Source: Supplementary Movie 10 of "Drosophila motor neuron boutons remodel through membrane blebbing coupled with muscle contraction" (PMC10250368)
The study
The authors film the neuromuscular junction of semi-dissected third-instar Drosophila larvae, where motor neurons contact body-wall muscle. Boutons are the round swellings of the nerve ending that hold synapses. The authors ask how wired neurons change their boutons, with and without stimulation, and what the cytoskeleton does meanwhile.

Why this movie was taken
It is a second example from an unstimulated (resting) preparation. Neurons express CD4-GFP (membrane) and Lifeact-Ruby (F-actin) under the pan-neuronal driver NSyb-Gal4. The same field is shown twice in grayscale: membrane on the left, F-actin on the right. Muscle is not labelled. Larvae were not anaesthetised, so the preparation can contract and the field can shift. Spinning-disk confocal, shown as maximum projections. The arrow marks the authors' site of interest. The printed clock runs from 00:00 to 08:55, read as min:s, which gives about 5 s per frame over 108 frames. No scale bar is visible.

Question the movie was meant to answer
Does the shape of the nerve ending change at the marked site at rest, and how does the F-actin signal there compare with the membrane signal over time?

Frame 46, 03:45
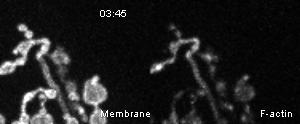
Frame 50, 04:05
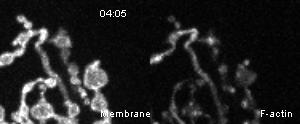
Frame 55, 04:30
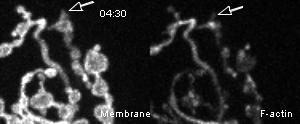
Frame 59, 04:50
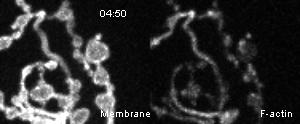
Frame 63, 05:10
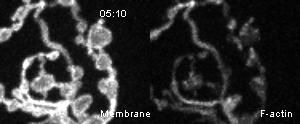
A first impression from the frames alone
Membrane projection appears within about 5 s and an F-actin spot shows inside it 15-25 s later. Frames: CD4-GFP has a low cap until 04:20, a tapered projection at 04:25-04:30, and a stalk cut off by the field edge at 04:50. Lifeact-Ruby is sparse there at first, then forms a separate outer spot from about 04:40 while the bouton body changes little. Knowledge: in other cells a bleb inflates with little actin and then regains a cortex. Inference: membrane-led outgrowth at a resting, wired terminal. Tilt during the drift and a thin cortex below detection remain alternatives.

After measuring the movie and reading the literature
No clear actin delay at one resting bud
In the one event filmed, a small actin-poor bud on a resting fly nerve ending jumps outward in one frame, but it and its faint actin signal were already there, so a 15-25 second wait before actin arrives could not be shown.

What cannot be decided comes first. This is one event in one movie, shown only as a maximum projection. There is no z-stack, volume marker or blur calibration, so growth, tilt and thin-cortex explanations cannot be separated with certainty.

Motor nerve endings of fly larvae can add boutons, and the authors argue that these push out like blebs, membrane first and with little F-actin. The first reader saw a projection appear within one frame and an F-actin spot follow 15-25 s later.

The membrane step is in the pixels. With the bouton tracked, outer membrane signal doubles between frames 53 and 54 (869 to 1859) and stays at 1523-1720 to frame 58. But the bud was not new: its outer signal had already reached 1131 at frame 47 and 1349 at frame 51.

The delay is not shown. Lifeact signal is present in the outer zone before the step (194-251 at frames 40-47; empty field 25 +/- 45), though part may be blur from the bright body. Inside the bud, Lifeact/CD4 is 0.271 +/- 0.038 before, 0.230 at frame 53, 0.274 and 0.279 at 54-55, and 0.295-0.308 at 56-58. That late climb leans towards the reader but lies within about one SD of the earlier frames, and a dip smaller than about 28% would escape. An uncorrected measure did dip at frame 54 (0.18). Movie 11 shows that the ratio can detect a large rise (0.093 to 0.236), not a small one. The spot does become more distinct (2.79-fold at frame 57), but a weaker one stood there at frame 52 (1.55).

The step may be partly geometry. The arch-to-bouton vector rotates, the body brightens, and frame 54 carries a transient distortion. Extension is slightly favoured because the longer profile outlasts that distortion, and a stalked bud remains at frames 99-108.

The source paper already shows this site: Supplementary Fig. 8a outlines a bud at 03:12 and weak actin inside later. Its text reports growth without prominent F-actin at rest, and Supplementary Fig. 6c reports actin assembling after expansion. Figure and movie clocks disagree; the true interval may be 8 s (inference).

Movies 6 and 9 also show low-actin buds; none tests a seconds-scale delay. The nearest other paper opened, PMC6709223, concerns vesicles and filopodia. The low-actin bud is the authors' result; the delay is unproven here, and its cause untested.

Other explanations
(1) Tilt, or motion during the stack, is the sole cause of the step: about 35%. For: rotation, brightening, distortion at frame 54, earlier length fluctuation. Against: longer profile at 54-58 after landmark distances return. 
(2) Bleb with delayed actin (reader's reading): about 25%. For: ratio climb 0.230 to 0.308 over frames 53-57 and sharper spot; authors' Supplementary Fig. 6c describes assembly after expansion in another resting bouton. Against: ratio at 54-55 equals the earlier mean and a spot exists at 52. 
(3) Actin-containing filopodium: about 10%. For: tapered shape; filopodia reported at this junction (PMC6709223). Against: low Lifeact/CD4; stalked bud later. 
(4) Blur from the bright bouton body supplies the early distal Lifeact: not tested. It would weaken the evidence against rival 2. A separate spot at frame 52 with a gap argues that blur is not all of it. 
(5) Lifeact misses thin cortex: cannot be excluded. 
These overlap and do not sum to one.

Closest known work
PMC10250368 (source, opened): same site, same conclusion of low-actin buds at rest, and actin assembly after expansion in another example; it does not state a seconds-scale delay for this event. PMC6709223 (opened at passages): filopodia and rapid budding at the same junction, sorted by vesicle content; no membrane-versus-F-actin timing in passages read. PMC7817837 and PMC4632591 (abstracts only): bleb expansion and cortex reassembly or retraction outside neurons. Left as new: only the ratio measurement and the clock mismatch for one event, not a new phenomenon.

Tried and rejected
Uncorrected distal ratio 0.25 at frame 53 and 0.18 at 54 looked like the predicted dip; after channel shift and arrow masking they were 0.230 and 0.274. The correction matters to the conclusion, and its regions differ from the first measure. Frame-53 Lifeact of 86 at 10 px was arrow overlap. Bleaching rejected: body ratio flat, 0.60-0.73. Duplicate frames: none. Frames 59-61 unusable (field edge); the view jumps at 98-99, so late frames show persistence only. Control limits: the Movie 11 ratio rises from 0.093 to 0.236, a large slow change in a different, well separated bouton; it does not prove sensitivity to a small dip in a bud touching a bright body. Movie 9: tracking held only for frames 11-32; bud ratio 0.369-0.459 against 0.529-0.591 for the neighbour, not a growth time course; it rose from 0.369 to 0.459 by frame 22, then 0.412. Movie 6 by eye only.

